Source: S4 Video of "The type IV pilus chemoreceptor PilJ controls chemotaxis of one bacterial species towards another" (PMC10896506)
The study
The authors ask how Pseudomonas aeruginosa, crawling on a surface with type IV pili (twitching motility), responds to peptides secreted by another bacterium, Staphylococcus aureus. They delete genes of the putative pilus chemosensory system, Pil-Chp, then live-image and track single cells.

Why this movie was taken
It shows the P. aeruginosa ΔchpB deletion mutant with wild type S. aureus. ChpB is the enzyme predicted to remove methyl groups from the putative chemoreceptor PilJ. The two species were mixed 1:1 and placed between a glass coverslip and an agarose pad. Single panel, phase contrast, 100× oil objective, no fluorescent marker; bacteria look dark. The paper draws S. aureus as round cocci; the elongated cells are P. aeruginosa. Imaging starts 2 h after inoculation; the printed clock runs from 2 hr + 0:00:00 to 2 hr + 3:00:38. Images were acquired every 1 s and the caption says every 40th was kept, but 212 frames over this clock would average about 51 s, so exact spacing is unsure. Scale bar 10 µm.

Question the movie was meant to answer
How do ΔchpB cells move over time, and in which directions relative to S. aureus?

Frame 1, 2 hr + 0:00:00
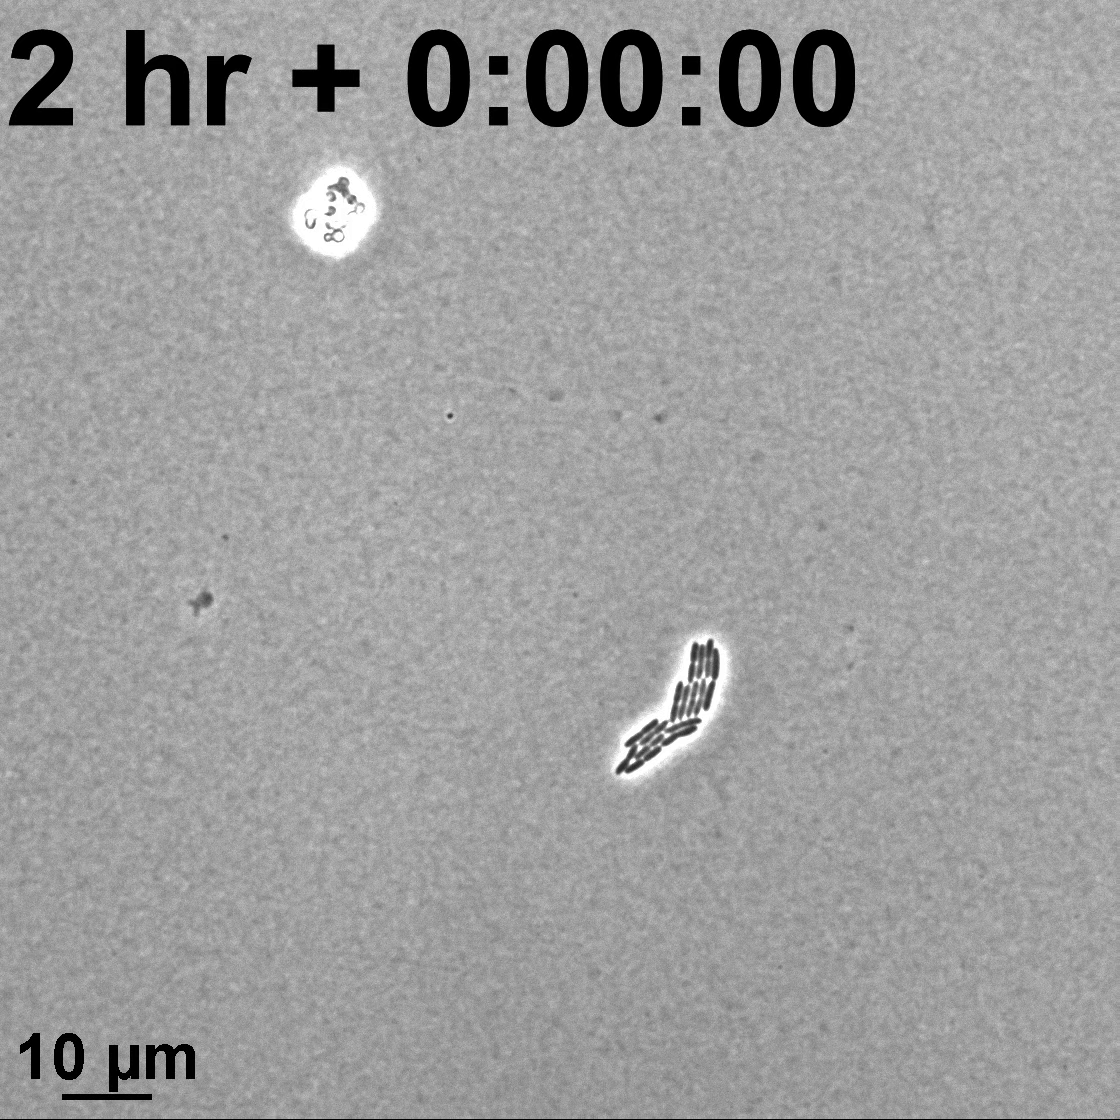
Two species share a thin surface layer here: *P. aeruginosa* ΔchpB rods and *S. aureus* cocci, which secrete peptides that can diffuse to the rods. *P. aeruginosa* twitches by extending type IV pili, attaching them and retracting them to pull the cell along. In current models, PilJ signals through the kinase ChpA to the regulators PilG and PilH, which influence pilus extension, retraction and reversals. By analogy with flagellar chemotaxis, PilK should methylate PilJ and ChpB should demethylate it, resetting the receptor so a cell can compare signal over time. Without ChpB, PilJ probably stays over-methylated. The test is whether these cells can still move, and whether they still bias their direction toward *S. aureus*; earlier work showed wild-type cells leaving their groups and heading for it.

At 2 h the rods remain together as one bent raft of roughly 16 cells, packed side by side and end to end, with no single explorers. They are probably mostly the descendants of one or a few founders that grew without dispersing. A compact *S. aureus* cluster sits about 60 µm away, its bright halo suggesting thick or stacked cells. The species have not touched, so any early influence would have to be diffusible. One frame cannot show motility or direction.

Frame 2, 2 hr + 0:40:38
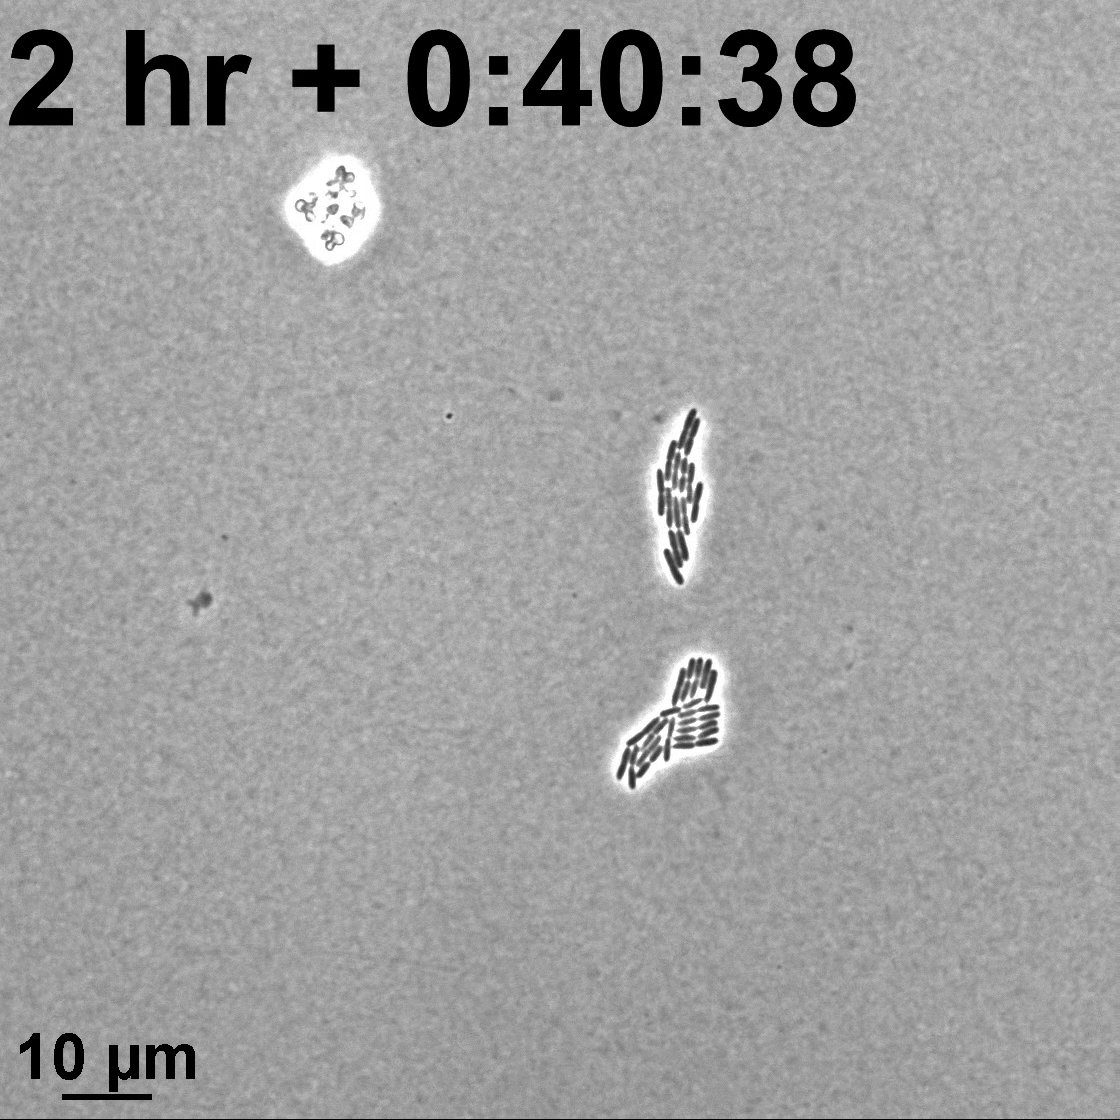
The ΔchpB rods have probably kept working type IV pili. A raft of nearly 20 cells now lies ahead of a similar-sized group still at the original site, with about 8 µm of bare surface between them. Growth alone could push touching cells apart but would not leave that gap, so the raft probably split, with one part twitching away. I cannot exclude a raft arriving from outside the field. Rod number has roughly doubled, about what one division round would give.

The leading raft is spindle-shaped, its cells aligned along its length, as expected when polar pili pull while neighbours stay side by side. Its nearest end is roughly 40 µm from *S. aureus*, versus nearly 60 µm before. Yet the shift mostly follows the old raft arm's axis, not the direct line to the cocci, so directional sensing is unproven.

Cells left behind include a block turned crosswise, from growth pressure or pilus pulling. No rods travel alone. The *S. aureus* cluster has enlarged slightly, consistent with growth.

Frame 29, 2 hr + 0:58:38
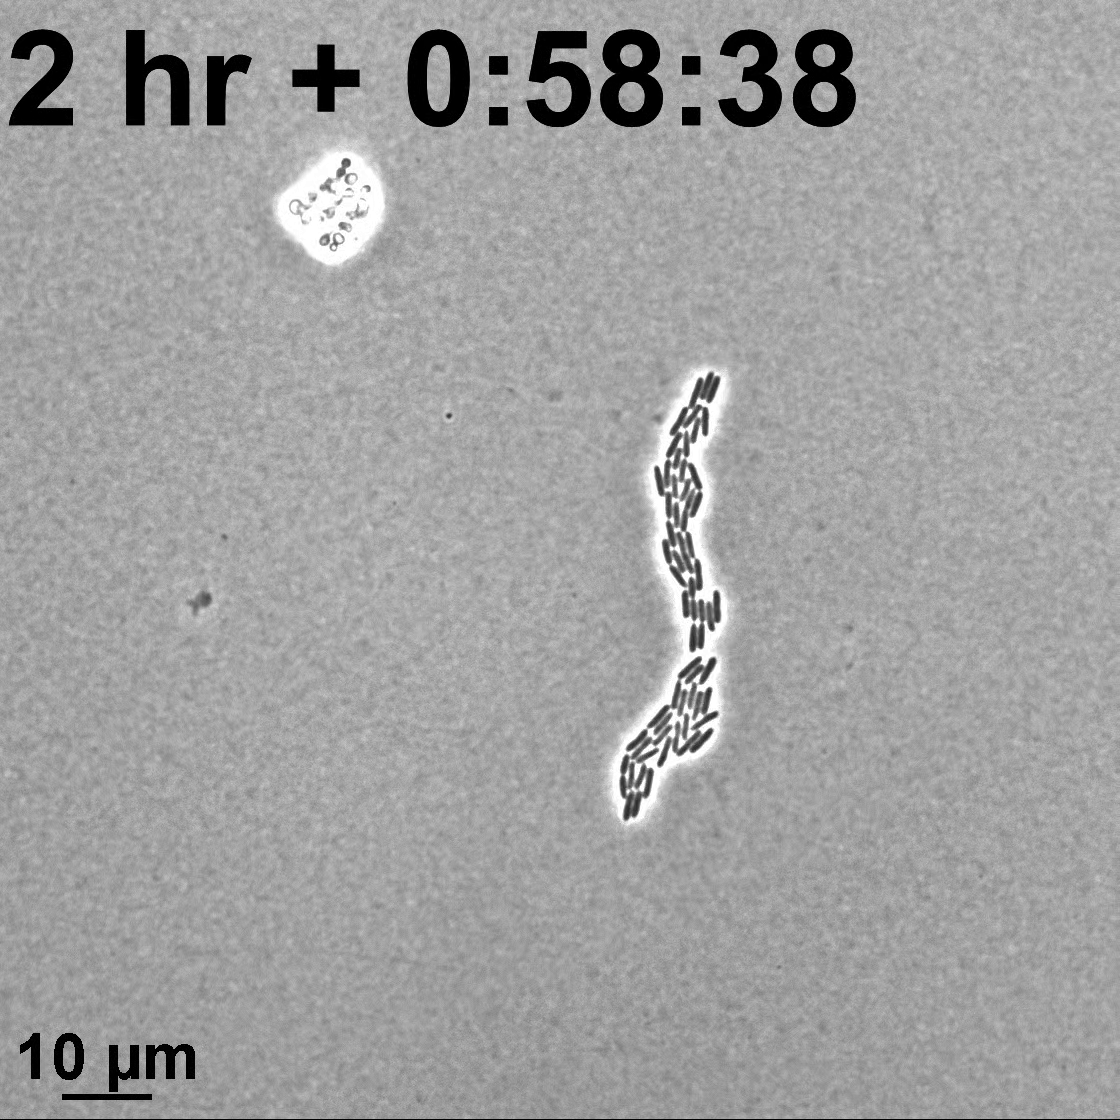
The ΔchpB rods are still pulling themselves along, but as joined groups, and they gained no ground on *S. aureus*. For about nine minutes the rear group barely shifted. Its crosswise block then fanned out and largely realigned, and the arm in front crossed the bare strip within roughly six minutes to meet the leading raft. About eight of those cells now sit at that raft's tail, nearly separated from the group behind. Growth adds rods throughout and probably built up pressure, but steady elongation would not easily produce such a sudden reorientation and partial detachment, so pilus retraction probably contributed.

The advancing cells may grip neighbours with their pili or follow a track left earlier; in other *P. aeruginosa* work, twitching cells follow furrows and matrix trails.

The leading tip advanced about 4 µm but veered aside, staying roughly 40 µm from the cocci, while the rear end extended away from them. This movement shows motility without clear attraction, and still no lone explorers.

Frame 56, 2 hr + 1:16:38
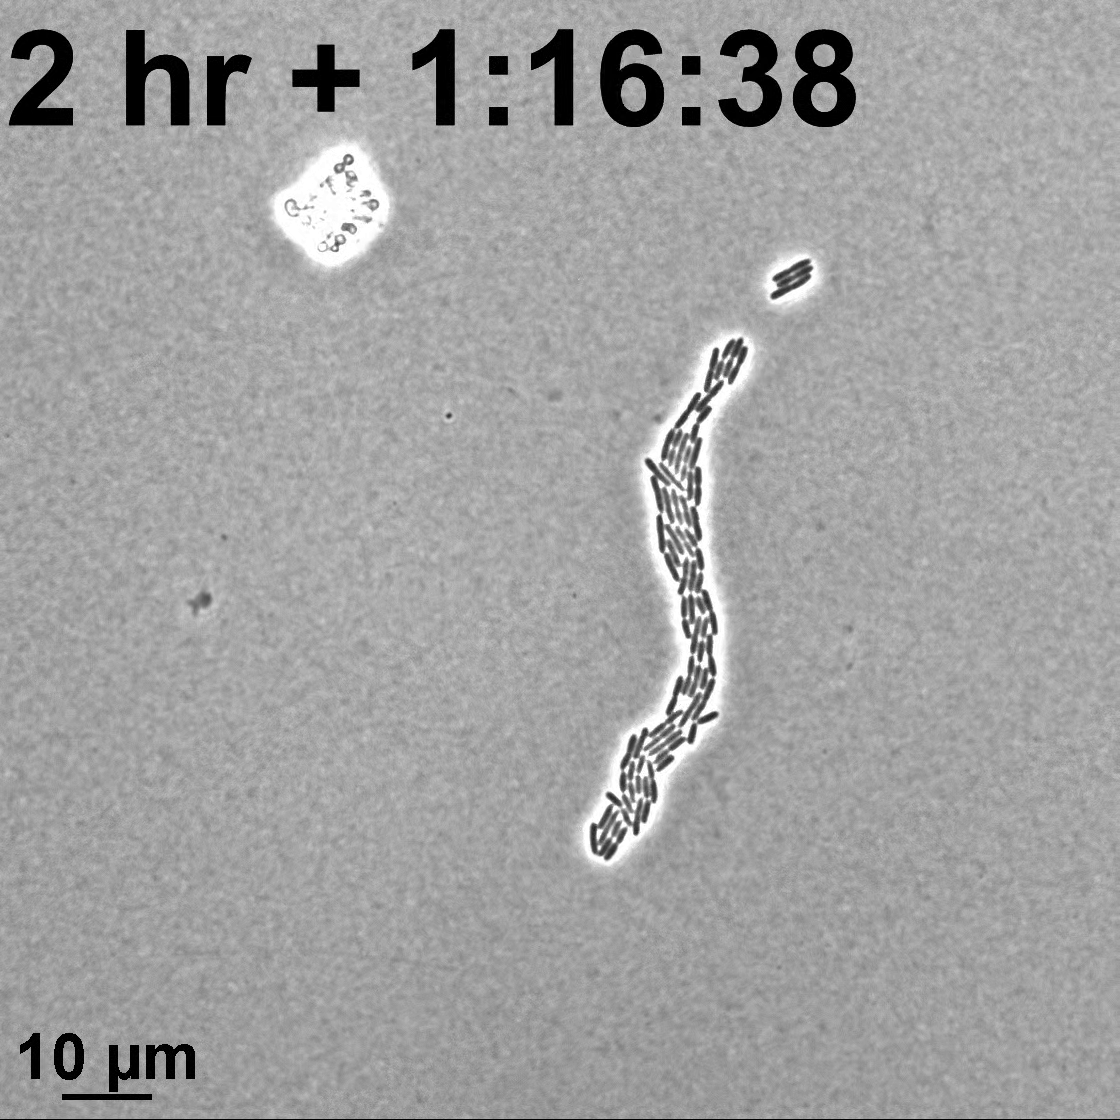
The ΔchpB cells have now shed a small moving packet, giving the clearest sign yet of active twitching, though it did not head for *S. aureus*. The front of the raft stretched out over about nine minutes. A side-by-side packet of about four rods then appeared ahead of bare surface within less than three minutes, while the raft's tip now ended slightly farther back. That points to cells leaving the tip: growth pressure cannot carry cells across a gap, so pilus retraction probably pulled them. The packet moved roughly 2 µm more and then almost stopped.

Its heading extended the raft's axis and veered past the cocci, leaving it about 44 µm from them, against roughly 40 µm for the earlier tip. Motility without bias fits impaired sensing, but one packet cannot establish that.

The near-break farther back closed, and the rear end lengthened away from *S. aureus*, mostly early on. Rods multiplied and packed into aligned files, so growth probably contributed there. There are still no solitary explorers.

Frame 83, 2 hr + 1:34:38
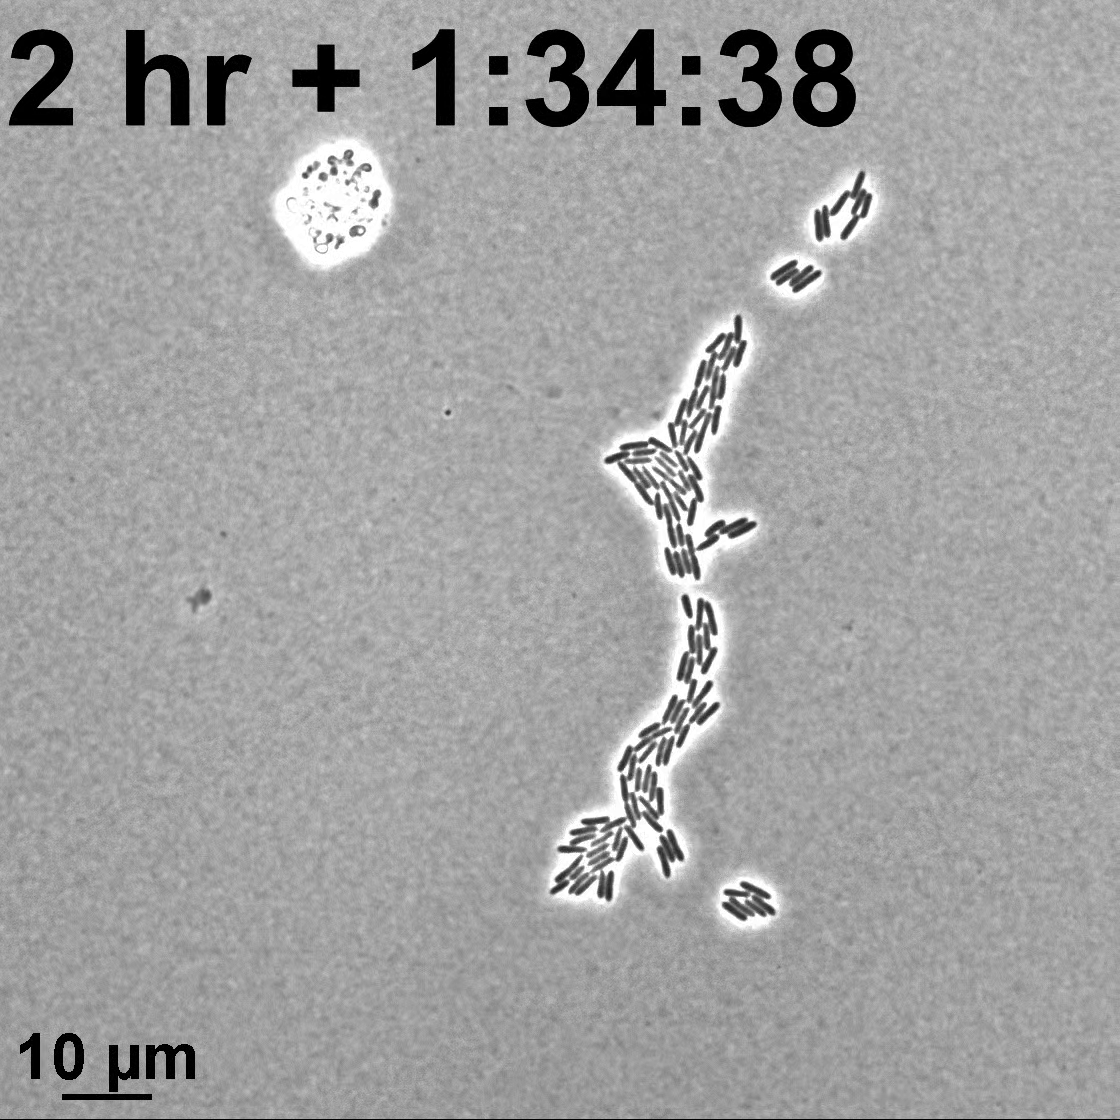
The ΔchpB rods have shifted from mainly stretching one raft to shedding, swapping and splitting groups, mostly after the first nine minutes. The raft's tip surged forward into the parked front packet and drew back within about 40 s, leaving a packet roughly twice as large. That jump is too sudden for division, so rods probably changed groups by pulling on neighbours. The enlarged packet then split: some rods stayed put while others moved farther along the old axis, ending about 48 µm from *S. aureus*. At the rear, a packet of about eight rods pinched off the fork within about 40 s and came to lie several micrometres away, again implying pilus retraction rather than growth. A small break opened in the main raft.

The groups took different directions. The rear packet and a side spur went away from the cocci, whereas a wedge on the raft's facing flank bulged to within about 35 µm. Packing and growth could explain that bulge, so it is weak evidence of attraction. Overall, motility is active but shows no consistent bias. Cells still travel side by side, perhaps because pili or surface contacts hold neighbours together, and none has left alone.

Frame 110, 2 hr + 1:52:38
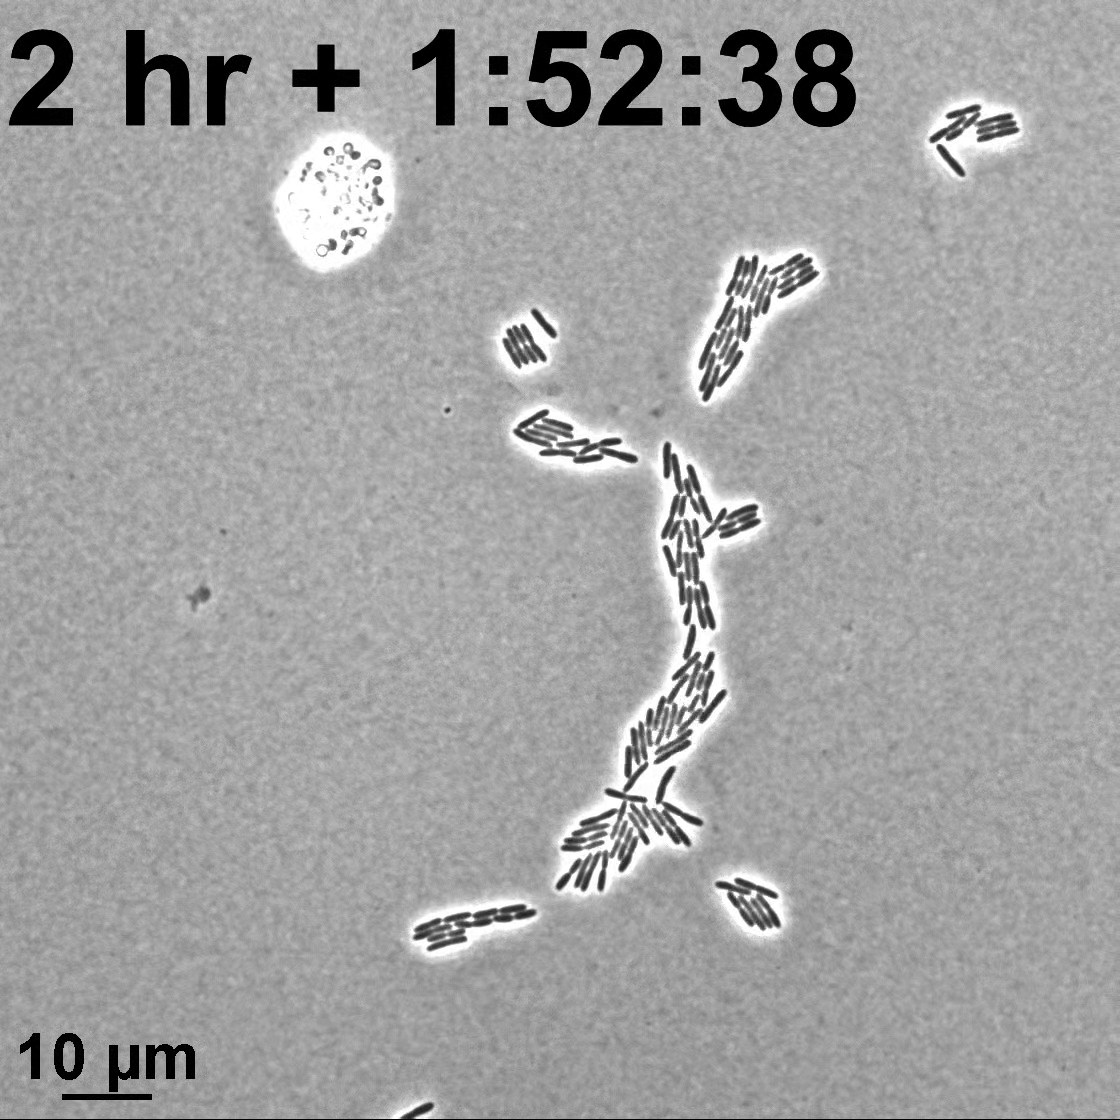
The ΔchpB rods now break up mainly through pilus-driven group movement, and one group has clearly approached *S. aureus*. The facing flank's wedge became an arm over about twelve minutes; its bent tip then detached as a packet of about six rods, now roughly 18 µm from the cocci, and the arm broke free behind it. Growth alone no longer explains that earlier bulge.

Other groups went elsewhere. Two left the rear fan heading away from *S. aureus*; the second appeared within three minutes, then travelled at roughly 5 µm/min and has almost left the field. The raft's front necked, reached the parked packet while still joined behind, and only then tore from the raft, while the leading packet moved to about 60 µm from the cocci.

Motility is therefore robust, with late bursts, but directions remain mixed; one approach could be sensing or chance. Single rods briefly stood apart near the leading packet and in the raft's gap, which then closed, so solitary cells occur without sustained lone exploration.

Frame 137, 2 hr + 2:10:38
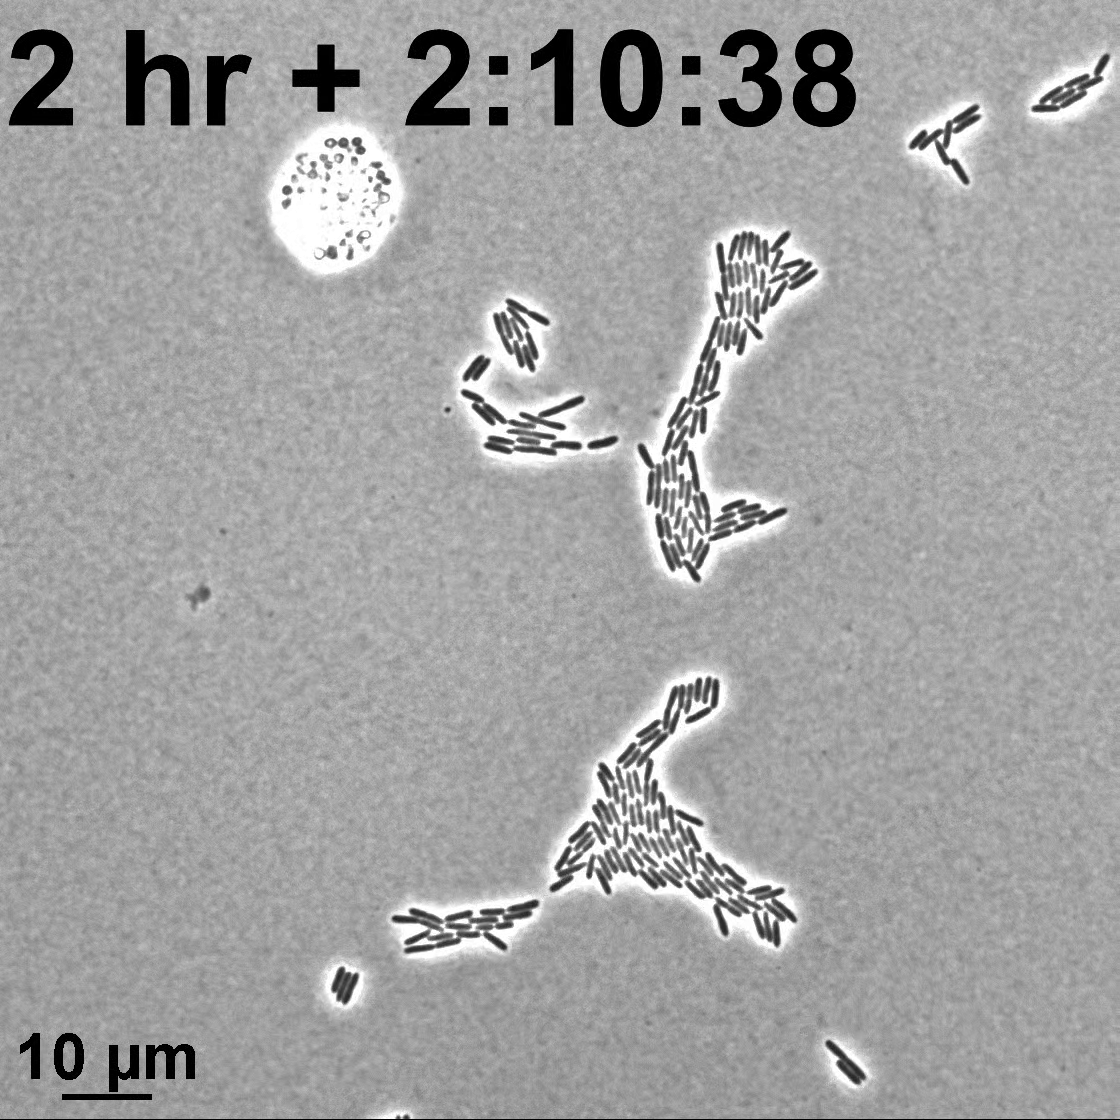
The ΔchpB rods are pulling back and forth more than they are spreading toward *S. aureus*. The raft's middle broke and rejoined repeatedly, then opened to an 11 µm gap as the facing ends shortened and thickened. Its front rejoined the forward group within about three minutes, parted late and reconnected. Growth cannot alternately open and close gaps, so pilus pulling in changing directions, perhaps with reversals, is probable.

The packet that had approached the cocci stalled about 15 µm away, elongating and gaining a few rods, which weakens the case for attraction. Late on, however, its parent arm extended a short file, with a pair just ahead, in roughly the cocci's direction.

Movement elsewhere went away from *S. aureus*. A rear packet rejoined the fan, then about two rods left that side at 1.5–2 µm/min, while a trio left the other rear arm. Part of the leading packet moved off early, then slowed. Small groups thus disperse actively, without consistent bias.

